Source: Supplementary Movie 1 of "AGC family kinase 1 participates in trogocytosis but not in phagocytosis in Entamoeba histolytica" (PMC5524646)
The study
The authors study two related protein kinases, EhAGCK1 and EhAGCK2, each with a PH domain (a type of domain that can bind membrane lipids). They silence the genes, express tagged or kinase-dead versions, and film living amoebae to ask what part each kinase plays in movement and in different kinds of uptake.

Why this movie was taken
It is the basic view of EhAGCK1 in normal living trophozoites (the amoeboid stage), for comparison with films of uptake. The cells constitutively express full-length wild-type EhAGCK1 with GFP at its N terminus; green shows where the tagged protein is. No other label is described for this movie. Single panel, Zeiss LSM780 confocal, 63x oil objective, 35 °C. The printed clock runs from 0.000 to 1.650 s over 12 frames, about 0.15 s apart. The white scale bar is probably 10 µm, as in the matching figure; the movie description does not give its length.

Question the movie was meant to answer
Where is GFP-EhAGCK1 in living trophozoites, and does its distribution change as the cells change shape?

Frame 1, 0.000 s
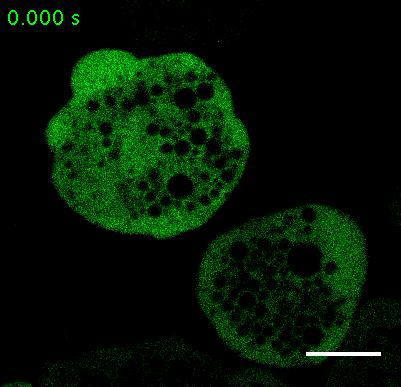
Entamoeba histolytica trophozoites move by actomyosin contraction, which drives cytoplasm into blunt pseudopods and blebs, and they feed through a large, changing population of endocytic vacuoles. EhAGCK1 is a kinase whose PH domain could dock on phosphoinositides; in many cells, PI3K products recruit such kinases to the membrane where signalling is active. The film asks whether ordinary shape change is enough to concentrate GFP-EhAGCK1 at the surface, or whether the kinase stays in the cytosol without an uptake target.

At this moment, two well-expressing trophozoites, roughly 20–27 µm across if the bar is 10 µm, hold the kinase throughout their cytosol. It is excluded from the lumens of many round compartments, probably endocytic vacuoles, and neither their rims nor the plasma membrane shows a clear enriched line. The upper amoeba carries several rounded protrusions, the largest a vacuole-free dome with strong signal; the smoother lower amoeba has a similar clear zone along one flank. That signal fills the dome rather than lining its edge, so it probably reflects organelle-free cytosol, or greater cell thickness in the optical section, more than membrane recruitment. One frame cannot show whether the dome is extending or retracting. The faint neighbours probably express less or lie partly out of focus.

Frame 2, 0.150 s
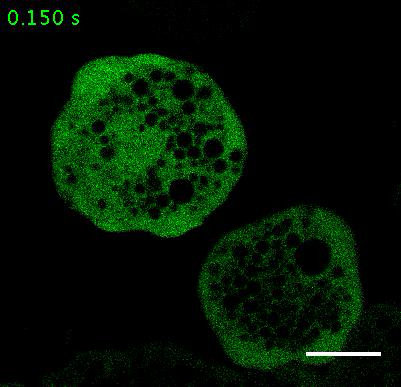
The upper amoeba is drawing its dome back into the cell body without pushing out a comparable lobe anywhere in this section, so the displaced cytoplasm probably spreads through the cell or out of the plane under actomyosin tension. The dome, whose direction was unclear before, has flattened into a broad shoulder and the small lobe beside it has smoothed away. A shallow furrow now parts two low swellings on the opposite side, but no edge advances by more than about 0.6 µm and the cell's sectioned area falls by about 5%. The lower amoeba is the one extending: its base advances about 2 µm on either side of a new cleft, while its flank sinks over 1 µm and its largest vacuole lies about 1 µm closer to that surface as the clear zone narrows. By the printed clock these shifts imply about 10 µm/s, too fast for edge growth by actin assembly alone, but without an independent check on the interval, speed cannot separate bulk flow from actin-driven growth.

GFP-EhAGCK1 stays diffuse and excluded from vacuole lumens. Neither the retracting dome nor the new bulges gain a clear membrane line, supporting the idea that the dome's signal was vacuole-free cytosol. This change of shape has not visibly recruited the kinase.

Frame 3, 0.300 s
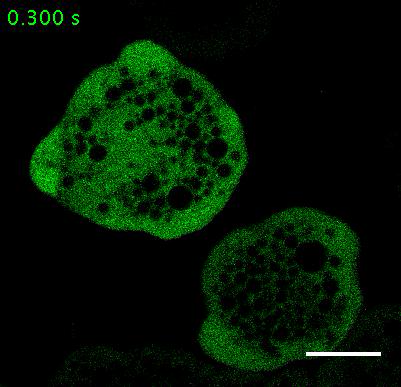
Both amoebae are now pushing out new blunt lobes, probably blebs: where the membrane lets go of its actin cortex, contractile pressure fills it with cytosol. Bleb-like, pseudorandom exploration is described for this species before it commits to a pseudopod (PMC10217974). The upper cell's old shoulder has subsided as one lobe advances about 3 µm from its flank and another about 2 µm from its top. The lower cell's basal cleft has smoothed out, and a similar lobe swells beside it.

GFP-EhAGCK1 fills these lobes through their depth, without a clear line at the membrane. The flank lobe meets the cell body at a nearly straight step in signal, within about 1 µm of the old outline, with vacuoles held behind it. This would fit the old cortex persisting as a sieve that passes cytosol and soluble kinase but blocks organelles; actin is not labelled, so that is a guess. The extra brightness probably reflects organelle-free cytosol or lobe thickness, though local enrichment is not excluded.

By the printed clock the flank advances at about 20 µm/s, whereas whole trophozoites crawl at about 1 µm/s (PMC6117912) and blebs elsewhere swell over 10–30 s (PMC4632591). The clock probably understates the interval, so the bleb reading rests on lobe shape, not speed.

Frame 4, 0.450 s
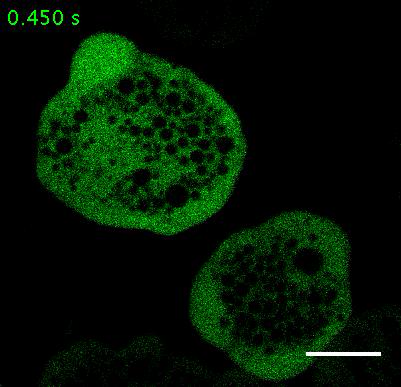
The upper trophozoite has replaced one set of lobes with a new, larger one, as expected if its cortex gives way at one site after another under contractile pressure. A rounded dome about 8 µm wide now stands beside the former top lobe's position; it is either a new bleb or the old one spreading sideways. The flank lobe has merged into the broadened cell body, and vacuoles now lie where they had been held back. The loss of that straight boundary fits a temporary cortical sieve breaking down. The lower amoeba has also rearranged its vacuole-free margins, with one bulging at its flank and another at its base.

GFP-EhAGCK1 fills the new dome without a membrane line, while the former flank lobe has lost its extra signal. The kinase's brightness therefore follows fresh, clear cytoplasm. Because the dome outshines even vacuole-poor central cytoplasm, exclusion of unresolved organelles, lobe thickness or some local enrichment may contribute. So much remodelling in 0.15 s strengthens doubts about the clock.

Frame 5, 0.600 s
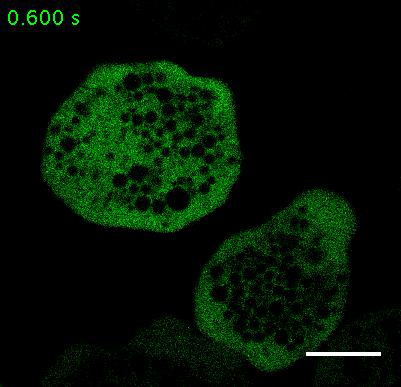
The upper trophozoite has lost its large dome from this optical section, while the lower one pushes a broad lobe from the flank near it. Each amoeba is probably shifting its own cytoplasm as cortical tension and weak sites change. The upper cell's outline has dropped about 4 µm, leaving a low cap with vacuoles beneath it and a new shoulder on the neighbouring flank. Resorption is likely, though the dome may have rolled out of focus. In other cells bleb retraction takes 1–2 minutes (PMC4632591), so this is a further reason to doubt the clock.

The lower cell's lobe advances about 3.5 µm as its basal bulge narrows. Small vacuoles reach into one side of the lobe without a straight boundary, so a cortical sieve is not evident here. The large vacuole has shrunk in section or left the plane. A faint neighbour also spreads a broad rounded lobe beside the lower cell, so protrusion is not limited to bright expressers.

GFP-EhAGCK1 fills the lower cell's new lobe only slightly more strongly than its other clear margins and leaves no bright patch where the upper dome was. If the dome was resorbed rather than lost from focus, that argues against stable local docking.

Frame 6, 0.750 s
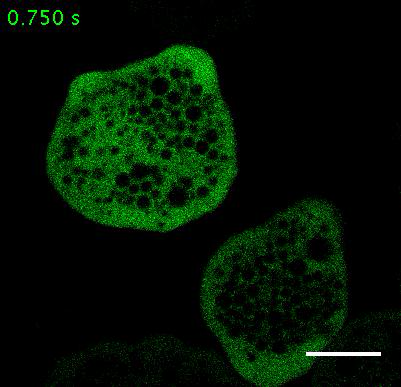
The upper trophozoite is driving cytoplasm into a new lobe at its top, about 3.5 µm beyond the old outline, while the adjacent shoulder draws back. Flow appears local: a recognisable cluster of vacuoles near this side shifts roughly 4 µm toward the lobe, but those at the opposite end barely move. The cell is therefore deforming internally rather than simply drifting, as expected if contractile pressure drives fluid toward a weak stretch of cortex.

The lower amoeba reverses its previous change. Its flank lobe recedes and dims as vacuoles come to occupy it, while its base bulges at least 2 µm into a broad, vacuole-free lobe, probably receiving displaced cytosol. A large vacuole profile reappears near the flank, so the earlier shrinkage was more likely a change of plane.

GFP-EhAGCK1 is brightest in both fresh lobes, but through their depth rather than along the membrane, again tracking clear cytoplasm. Some enrichment within the lobes remains possible without a volume marker.

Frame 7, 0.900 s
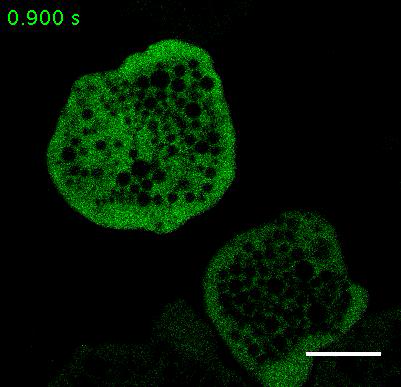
The lower trophozoite has opened a new bleb-like lobe on its flank while its other protrusions give way, probably because pressurised cytosol escapes wherever the cortex is weakest. The lobe stands about 3 µm beyond the former outline, and its inner edge roughly follows that outline, with vacuoles held behind. This revives the idea of a persisting cortical sieve, still a guess without an actin marker. Meanwhile the flank lobe nearer the upper cell recedes almost 2 µm and the basal lobe narrows.

The upper amoeba widens its top lobe instead of mainly lengthening it: a small secondary bulge appears beside it, separated by a notch, as if the cortex were yielding sideways. Vacuoles now occupy the lobe's older side and the opposite shoulder, which has dimmed.

GFP-EhAGCK1 fills the new flank lobe and the spreading cap without a clear membrane line, and loses prominence where vacuoles return, again fitting a largely cytosolic kinase. A faint neighbour also extends a rounded lobe, so this activity is not confined to bright expressers.

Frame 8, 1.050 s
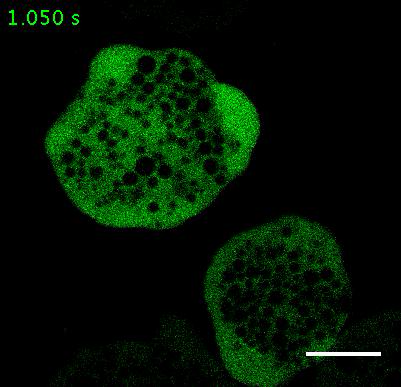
The upper trophozoite has switched its outflow from the broad top cap to two separate sites, probably because its cortex failed in new places while contractile pressure stayed high. The small secondary bulge has grown into a lobe advancing about 3 µm, while vacuoles fill the former cap and the neighbouring shoulder sinks. On the opposite flank a new bleb-like lobe stands about 3.5 µm beyond the old outline. Its inner edge is sharp, with vacuoles held behind, but along much of its length it lies roughly 1.5 µm inside that outline. A leftover cortex could therefore be the barrier only if it had contracted inward after the membrane lifted off; a few vacuoles enter the lobe's lower, dimmer part, so any barrier is incomplete. The deep central vacuoles shift less than 1 µm, so the cell is not simply drifting.

The lower amoeba has lost its flank bleb, by resorption or movement out of plane, and its basal lobe has shifted sideways.

GFP-EhAGCK1 is brightest in the new flank lobe, but throughout its depth without a membrane line. It outshines vacuole-poor central cytoplasm, so lobe thickness, exclusion of unresolved organelles or some enrichment remain possible.

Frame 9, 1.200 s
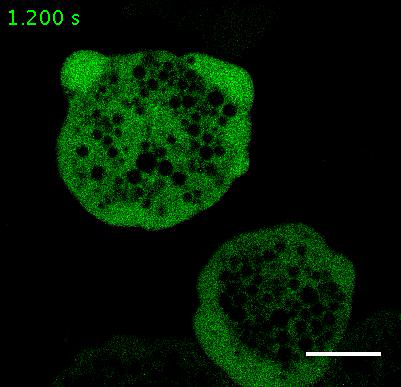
The upper trophozoite has shifted both its lobes along its margin, probably because cortex tears beside each existing bleb while its older side is rebuilt and pulled back. The secondary bulge gives way to a rounded knob about 4 µm farther along, and the flank bleb's brightest zone moves toward the cell top, where the edge advances almost 3 µm. Two vacuoles now lie close to that bleb's former site, and the opposite shoulder recedes. In other cells, blebs travelling around the cortex are called circus movements; at this sampling, separate neighbouring blebs look the same. The deep vacuoles barely move, so whole-cell rotation is unlikely.

The lower amoeba spreads its basal lobe about 2.5 µm up one flank and bulges opposite. The crescent's inner edge lies inside the old outline, so a sieve left exactly at the former cortex does not explain it.

GFP-EhAGCK1 fills knob and crescents without a membrane line, and dims where vacuoles return, so it still tracks clear cytoplasm.

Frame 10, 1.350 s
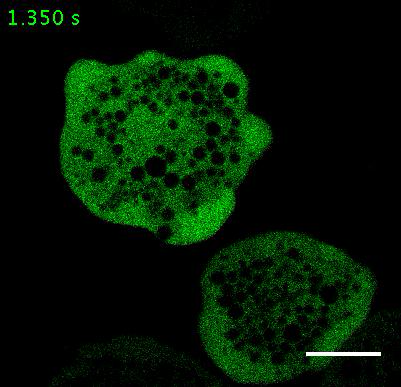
The upper trophozoite is again moving its outflow, now to two clear lobes, one on its flank and a larger one at its base facing the lower amoeba; each stands about 3 µm beyond the old outline. As the knob flattens and the opposite crescent fades, deep vacuoles shift about 1 µm toward the new lobes, as expected if pressure drives flow there. A vacuole-like profile now lies at the basal lobe's edge; it may instead be a membrane fold, and nothing shows it opening outside.

The lower amoeba's flank bulge advances about 3 µm, but vacuoles go with it while its basal margin recedes. This is probably bulk endoplasmic flow rather than a cleared bleb.

GFP-EhAGCK1 draws no membrane line. The old knob dims while still largely vacuole-free, and the new flank lobe is dimmer than the basal one, so visible vacuole exclusion alone, which I stressed earlier, does not set brightness. Lobe thickness, unresolved organelles or brief enrichment in fresh lobes could contribute.

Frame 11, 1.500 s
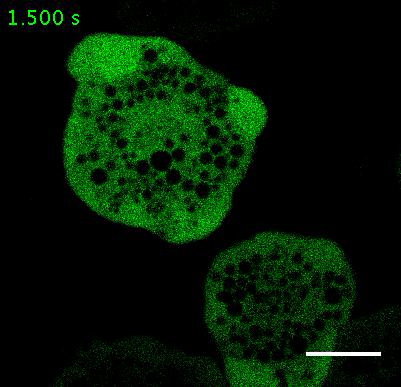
The upper trophozoite has switched its main outflow from its base to the opposite end, probably because the basal cortex is rebuilding while the top gives way. A dome about 9 µm wide now stands roughly 4 µm beyond the old outline, as the neighbouring shoulder sinks; the basal lobe dims, and the flank lobe shifts toward the top. Deep central vacuoles move about 1 µm, more toward the flank lobe than toward the larger dome, and a vacuole at the opposite margin hardly moves. The dome was therefore probably filled from clear cytoplasm close by rather than by flow through the whole cell. The basal vacuole-like profile has disappeared, but no opening is visible.

The lower amoeba narrows while its base extends past the field edge as a clear lobe, with vacuoles held behind a nearly straight border. A dark slit there may be a membrane fold or a gap between two lobes.

GFP-EhAGCK1 fills the new dome without a membrane line. It drops sharply into neighbouring vacuole-poor cytoplasm, so visible vacuoles do not explain the step; fine organelles, lobe thickness or transient enrichment could. The dome's inner edge lies up to about 2.5 µm inside the old outline, partly because it takes in the clear former knob, so a sieve at the last outline is not a complete explanation.

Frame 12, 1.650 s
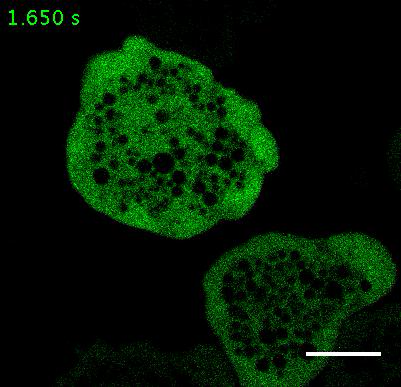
The upper trophozoite is dismantling its dome and shifting outflow along its flank, probably because rebuilt cortex contracts behind blebs while cortex beside them gives way. The dome's margin sinks almost 3 µm, leaving a small knob no farther out than the old outline, so it may be a remnant. On the flank, the former lobe recedes slightly while two scallops beyond it advance 3–4 µm, consistent with successive or travelling blebs. The deep vacuoles shift less than 1 µm.

The lower amoeba pushes a broad pseudopod almost 6 µm from its flank, with vacuoles following behind a clear front, while its base narrows and vacuoles enter the formerly clear lobe. By the printed clock that is over 35 µm/s, so I still doubt the interval.

GFP-EhAGCK1 dims by about a tenth to a fifth in the collapsing dome, which ends about as bright as the fresh flank scallops; none of them shows a membrane line. Across the film, its distribution changes with the lobes, but it shows no stable membrane docking; brief enrichment inside blebs remains untested without a volume marker.

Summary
Entamoeba trophozoites move when actomyosin contraction pressurises the cytoplasm and drives it into blunt lobes wherever the cortex is weak. This movie shows the lobes and the flow; pressure and cortex are inferred. At 0.000 s the upper amoeba carries a vacuole-free dome, which flattens by 0.150 s. New lobes follow at 0.300 s, and a dome about 8 µm wide stands at 0.450 s but has left the optical section by 0.600 s. A top lobe rises at 0.750 s and widens by 0.900 s, then outflow moves among flank, base and top, ending in flank scallops at 1.650 s. The lower amoeba alternates basal and flank lobes, makes a brief flank bleb at 0.900 s and finishes with a broad pseudopod that vacuoles enter. GFP-EhAGCK1 fills the cytosol throughout, stays out of vacuole lumens and is often brightest in fresh clear lobes, fading as they collapse or fill with vacuoles. The printed clock implies edge speeds of up to almost 40 µm/s, against about 1 µm/s for crawling trophozoites (PMC6117912). In the paper's film of red-cell uptake, a similar clock puts most of an engulfment within about a second, whereas erythrophagocytosis in another live study took about 3 min (PMC3531509). The interval is therefore probably seconds long, and I trust the order of events but not the rates.

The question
The movie answers the question largely. GFP-EhAGCK1 is mainly cytosolic: every frame shows diffuse signal excluded from vacuole lumens, with no clear line at the plasma membrane or vacuole rims. Signal in the lobes climbs smoothly from the edge to a plateau. In the paper's film of live CHO-cell uptake, the same tagged kinase lines narrow tunnels about five times brighter than nearby cytosol, so docking of that strength would have been seen here. Its distribution does change with shape. Many fresh lobes reach 1.3–1.6 times the vacuole-poor central cytoplasm (0.450, 1.200 and 1.500 s) and lose signal when they subside (0.600 and 1.650 s), leaving no stable membrane patch. The kinase is thus present in pseudopod-like lobes, as the authors describe, but presence is not recruitment. Much of the extra signal probably reflects clear cytosol or lobe thickness; without free GFP or a volume marker the movie cannot exclude modest enrichment, and weak or very brief docking could be missed. No uptake event is identifiable here.

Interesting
1. Some lobes outshine neighbouring vacuole-poor cytoplasm (0.450, 1.500 s), so visible vacuoles do not fully explain their brightness. Fine organelles, thickness or transient kinase binding could contribute. I am confident of the contrast, not its cause. Ratio imaging against free mCherry, with a PH-domain mutant, would separate these.

2. In the upper amoeba, outflow shifts along the margin while the deep vacuoles barely move (1.050–1.200 s, 1.500–1.650 s). Blebs may travel by tearing cortex on one side and rebuilding it on the other, or separate blebs may arise side by side; I am moderately sure of the shift only. Faster volumetric imaging with actin and membrane markers, and the original acquisition times, would decide.

3. Vacuoles sometimes stop at a sharp border within about 1 µm of the former outline (0.300, 0.900 s), suggesting residual cortex that sieves organelles. Other borders lie roughly 1.5–2.5 µm inside that outline (1.050, 1.200, 1.500 s), which fits a sieve only if the old cortex contracts inward after the membrane lifts, so my confidence is low. Imaging actin with vacuoles, then mildly disrupting actin, would test it.

